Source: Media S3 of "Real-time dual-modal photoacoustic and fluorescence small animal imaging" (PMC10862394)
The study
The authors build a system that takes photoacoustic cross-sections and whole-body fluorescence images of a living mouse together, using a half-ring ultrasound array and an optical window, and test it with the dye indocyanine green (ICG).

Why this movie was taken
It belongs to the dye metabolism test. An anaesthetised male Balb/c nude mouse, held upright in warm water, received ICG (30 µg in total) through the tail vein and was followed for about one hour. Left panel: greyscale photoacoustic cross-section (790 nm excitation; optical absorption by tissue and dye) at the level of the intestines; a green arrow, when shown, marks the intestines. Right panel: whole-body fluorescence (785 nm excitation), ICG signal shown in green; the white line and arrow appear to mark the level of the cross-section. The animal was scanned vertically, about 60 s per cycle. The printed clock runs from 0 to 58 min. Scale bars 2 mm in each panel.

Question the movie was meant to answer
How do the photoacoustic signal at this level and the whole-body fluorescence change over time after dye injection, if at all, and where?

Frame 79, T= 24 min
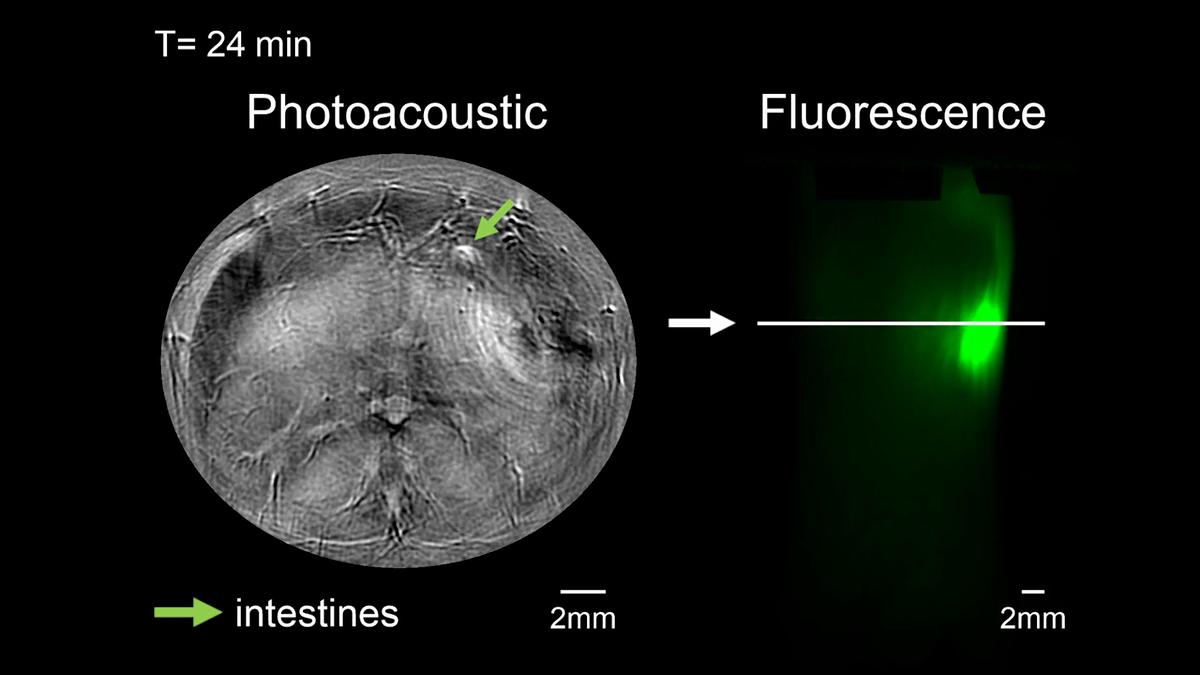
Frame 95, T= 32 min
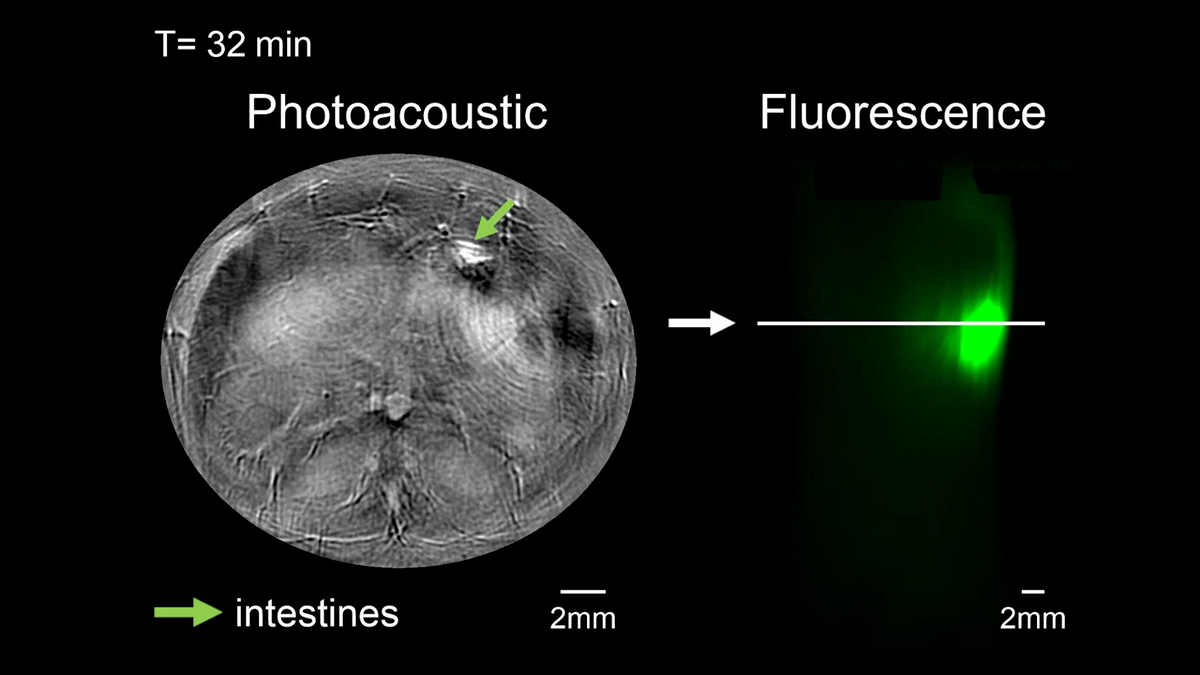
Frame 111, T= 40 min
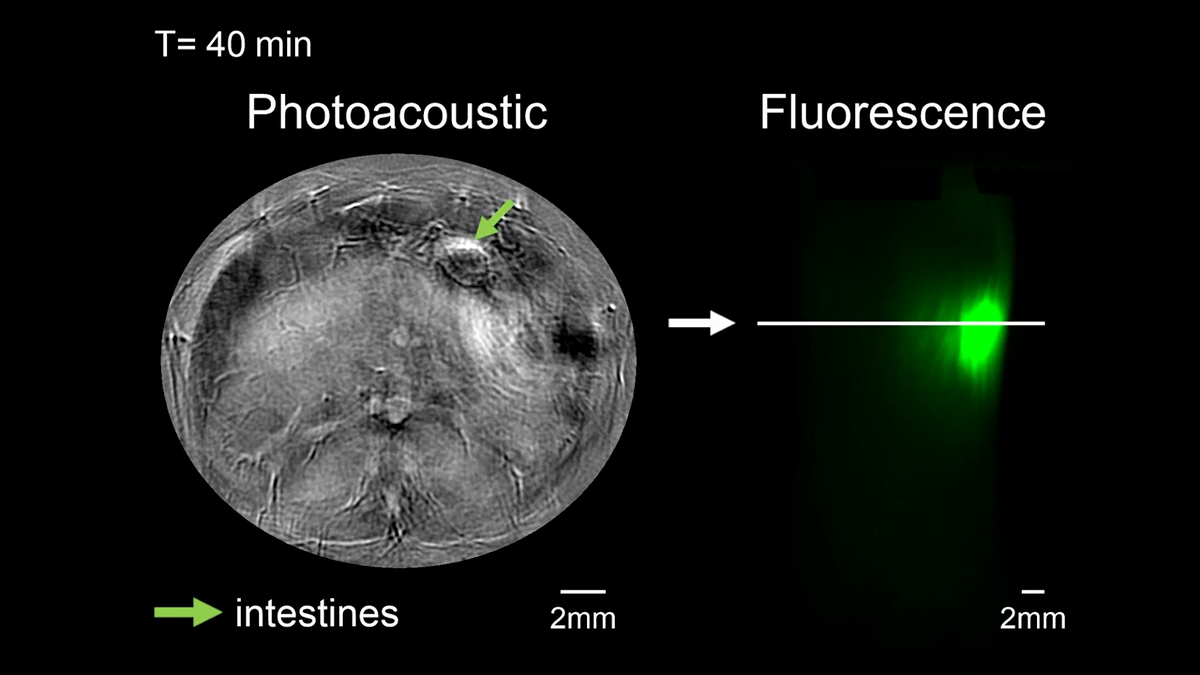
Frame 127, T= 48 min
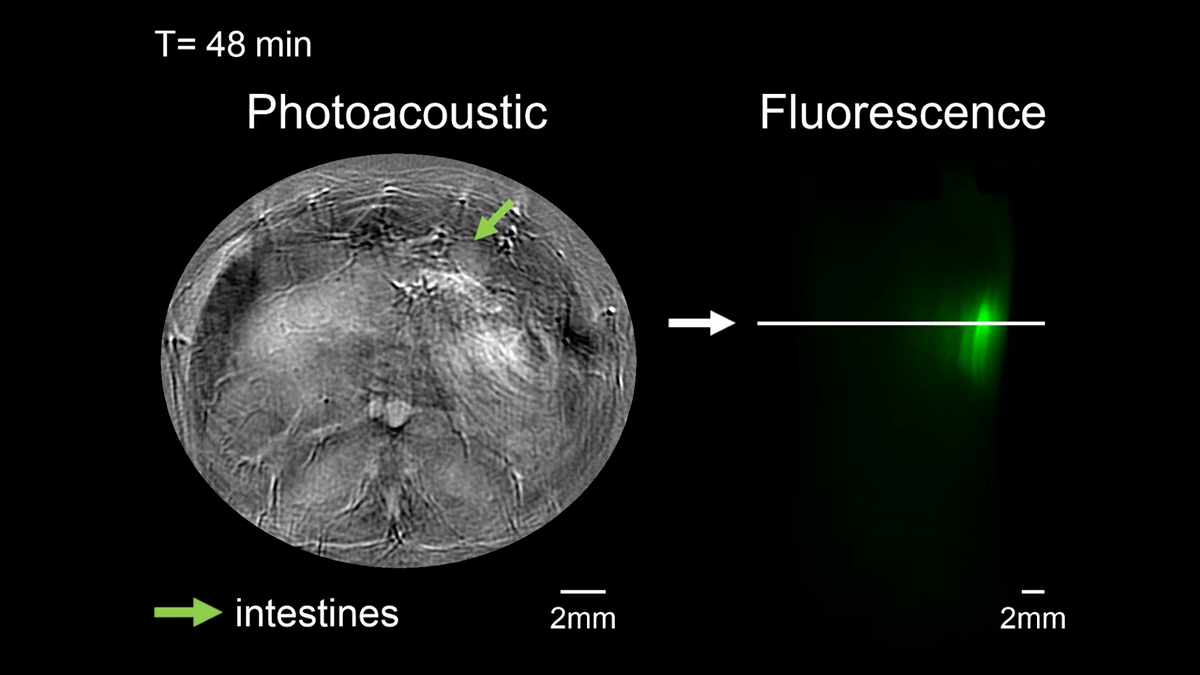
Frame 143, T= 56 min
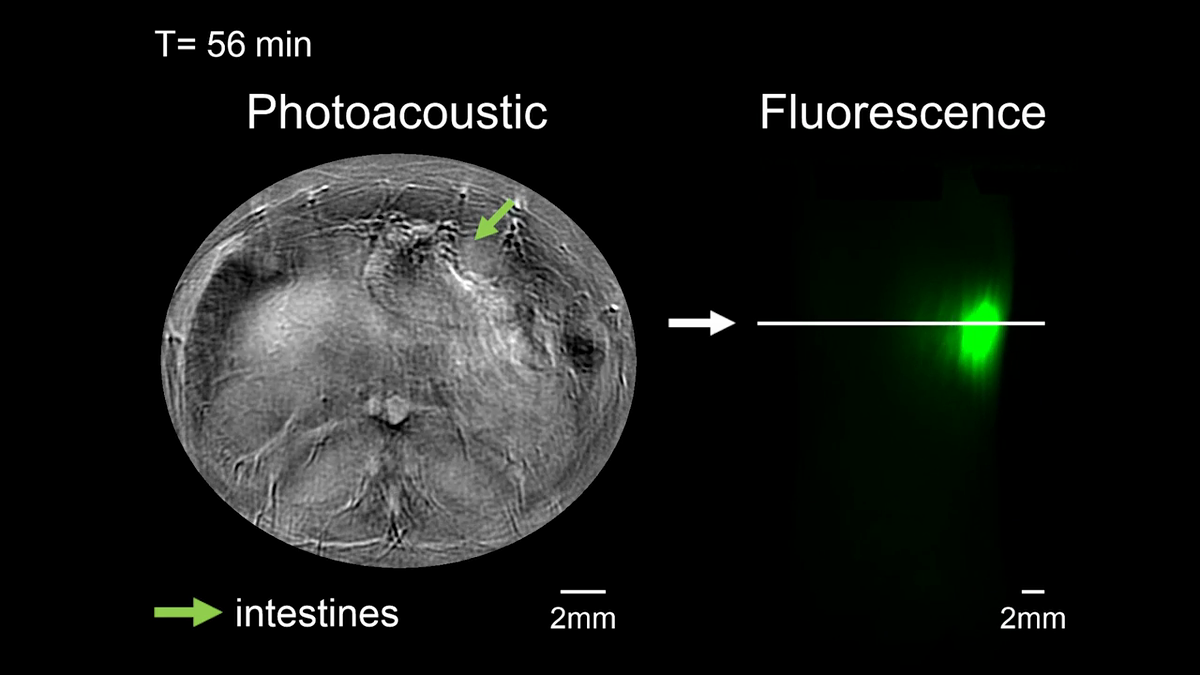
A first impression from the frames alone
The flank dye pool switches repeatedly between a broad oval and a narrow streak within nearly the same footprint. Seen: the oval shrinks to a streak at 26 min, is broad again by 28 min, narrows partly at 34-36 min, recovers by 38 min, collapses at 48 min, stays low to about 54 min, and is broad again at 56-58 min. Each recovery restores nearly the same outline, and the last low state is much longer than the first. Inference: a fixed segment, perhaps descending duodenum, may fill and empty in slow recurrent motor episodes, or one loop may repeatedly press against and leave the flank wall. Bile-borne dye moving steadily down the gut would not readily predict reversible losses at one place. The halo falls with the core, so saturation alone cannot explain the dips. With about one scan per minute, faster contractions could be aliased into an apparent slow rhythm.

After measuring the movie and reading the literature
Flank dye spot shrinks and returns twice
In one anaesthetised mouse, a glowing spot of liver-cleared dye on one flank shrank to a bright streak twice within the hour and broadened again in the same place, most likely because a stretch of gut lost part of its dye and was refilled, although the cause was not tested.

Untested first: this is one mouse, with no motility block, bile-duct ligation, fast recording or raw unclipped data, and the photoacoustic slice gives no independent support. What follows concerns two events in one animal.

After intravenous ICG, the liver takes up the dye and bile carries it to the bowel. In Media S3 it forms a bright focus on one flank from about 16 min. The first reader saw the focus narrow and broaden repeatedly. Two large cycles are confirmed. Area above half scale is 4743 px at 19 min, 699 at 26, 3652 at 29, 3709 at 42, 899 at 48 and 2598 at 57. The core is clipped, but the unsaturated halo falls too, by 81% and 66%. The streak stays bright (maximum 237 or more in S3), so the spot shrinks and does not vanish. Broad states lie within one another, but later ones are smaller. The 34-36 min change is slight in the halo.

An instrument fault is unlikely. Liver and trunk decay smoothly, and the body edge is fixed in both movies.

The decisive check is Media S2, apparently the same session at another height, photographed about 12 s later in each scan. It shows both falls. Detrended areas agree at r=0.95 and minute-to-minute changes at r=0.79, against time-shifted nulls of at most 0.26 and 0.29. The falls thus last minutes. They do not match exactly: the first is shallower in S2 (halo 58%), with the largest disagreement at 26 min, so something faster is present too.

The cause is inferred. A loop sinking from the wall should spread the halo. At the second fall the halo decay length is unchanged; at the first it lengthens from 31 to 41-43 px, so movement remains possible there. Liver keeps losing dye, giving a supply for refilling, and the maxima decline. I favour partial emptying and refilling of a bowel segment at about 50%. Duodenum, muscle contraction and any rhythm are not shown.

The paper does not report it. Its only figure of this experiment shows the intestine level at 0 and 30 min, and the text notes only arrival within about 30 min. The nearest paper opened, PMC7966380, images mouse gut motility with a gavaged absorber on a seconds scale. Kwon and Sevick-Muraca 2011, cited there, could not be read. What remains is a time course in one mouse of a known kind of event, with a practical warning: a single bowel reading in such a mouse may be off two- to five-fold in halo signal.

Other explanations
1. The loop slides away from the flank wall and back (about 20% as main cause). For: longer halo tail at the first fall; gut reshaping in the photoacoustic slice late in the movie. Against: fixed peak column (984-987) and unchanged decay length at the second fall.
2. Intermittent bile delivery without gut emptying (about 15%; overlaps with the lead). For: abrupt filling at 16-17 min. Against: supply alone does not explain loss in 2-3 min.
3. ICG self-quenching or lumen chemistry (about 7%). Not testable: the photoacoustic panel appears normalised (mean 69.4-70.1 in every frame).
4. Laser, gain, saturation or body movement (about 3%). Against: smooth trunk and liver, fixed body edges in both movies, unsaturated halo also falls.
5. Aliased fast contractions (about 5%). Against: S2-S3 agreement at about 12 s offset, far above nulls. For: the 26 min residual. Anaesthetised mouse segmentation is about 0.38 Hz (PMC7966380), not resolvable here.

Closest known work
Nearest opened: PMC7966380 (passages). Same: optical contrast imaging of gut motility in live mice, including anaesthetised ones. Differs: gavaged absorber, seconds scale; minutes-long loss and refilling of a bile-fed segment is not described in the passages read. It cites Kwon & Sevick-Muraca 2011, 'Non-invasive, dynamic imaging of murine intestinal motility', which I could not find or read; from memory it used ICG excreted in bile and may be nearer still.
PMC7817771 (passages): minute-rhythm clusters ex vivo in mouse, with rat motor complexes every 10-20 min reviewed; no dye or bile.
PMC7069080 (passages): ICG imaging of bile-duct peristalsis and excretion into duodenum; biliary tract, no repeated emptying of one bowel segment in the passages read.
PMC10771464 (passages): ICG position along rat gut at 4-20 h, static.
PMC11862125 (passages): ICG in rat duodenum and bowel at 1 h, static.
PMC10427354 (abstract only): oral ICG gut transit in people.
Left as new: only the time course of two losses and incomplete recoveries in this one mouse.

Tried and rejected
- Photoacoustic confirmation: no correlation above time-shifted nulls. The gut-change measure is only weakly validated: it is higher at 53-58 min (0.31-0.41), when bowel visibly reshapes, but it also follows spine change (r=0.42), so it partly reads motion.
- Laser, gain, drift, rotation: rejected.
- Saturation alone: rejected with the halo.
- My earlier wording that the spot faded almost completely: withdrawn, since its maximum stays at 236-255 and integrated signal falls by 54-66% in S3.
- 34-36 min as a third emptying: rejected, halo nearly flat at 30-33.
- Period: power is spread over about 21 to 7 min; none claimed.
- The S2-S3 focus offset is about 156-168 px, about 14-15 mm by the 22 px scale bar, against the stated 12.5 mm; unexplained, so the 12.5 mm spacing is not relied on.
- All ten searches used; absence from print is not established.

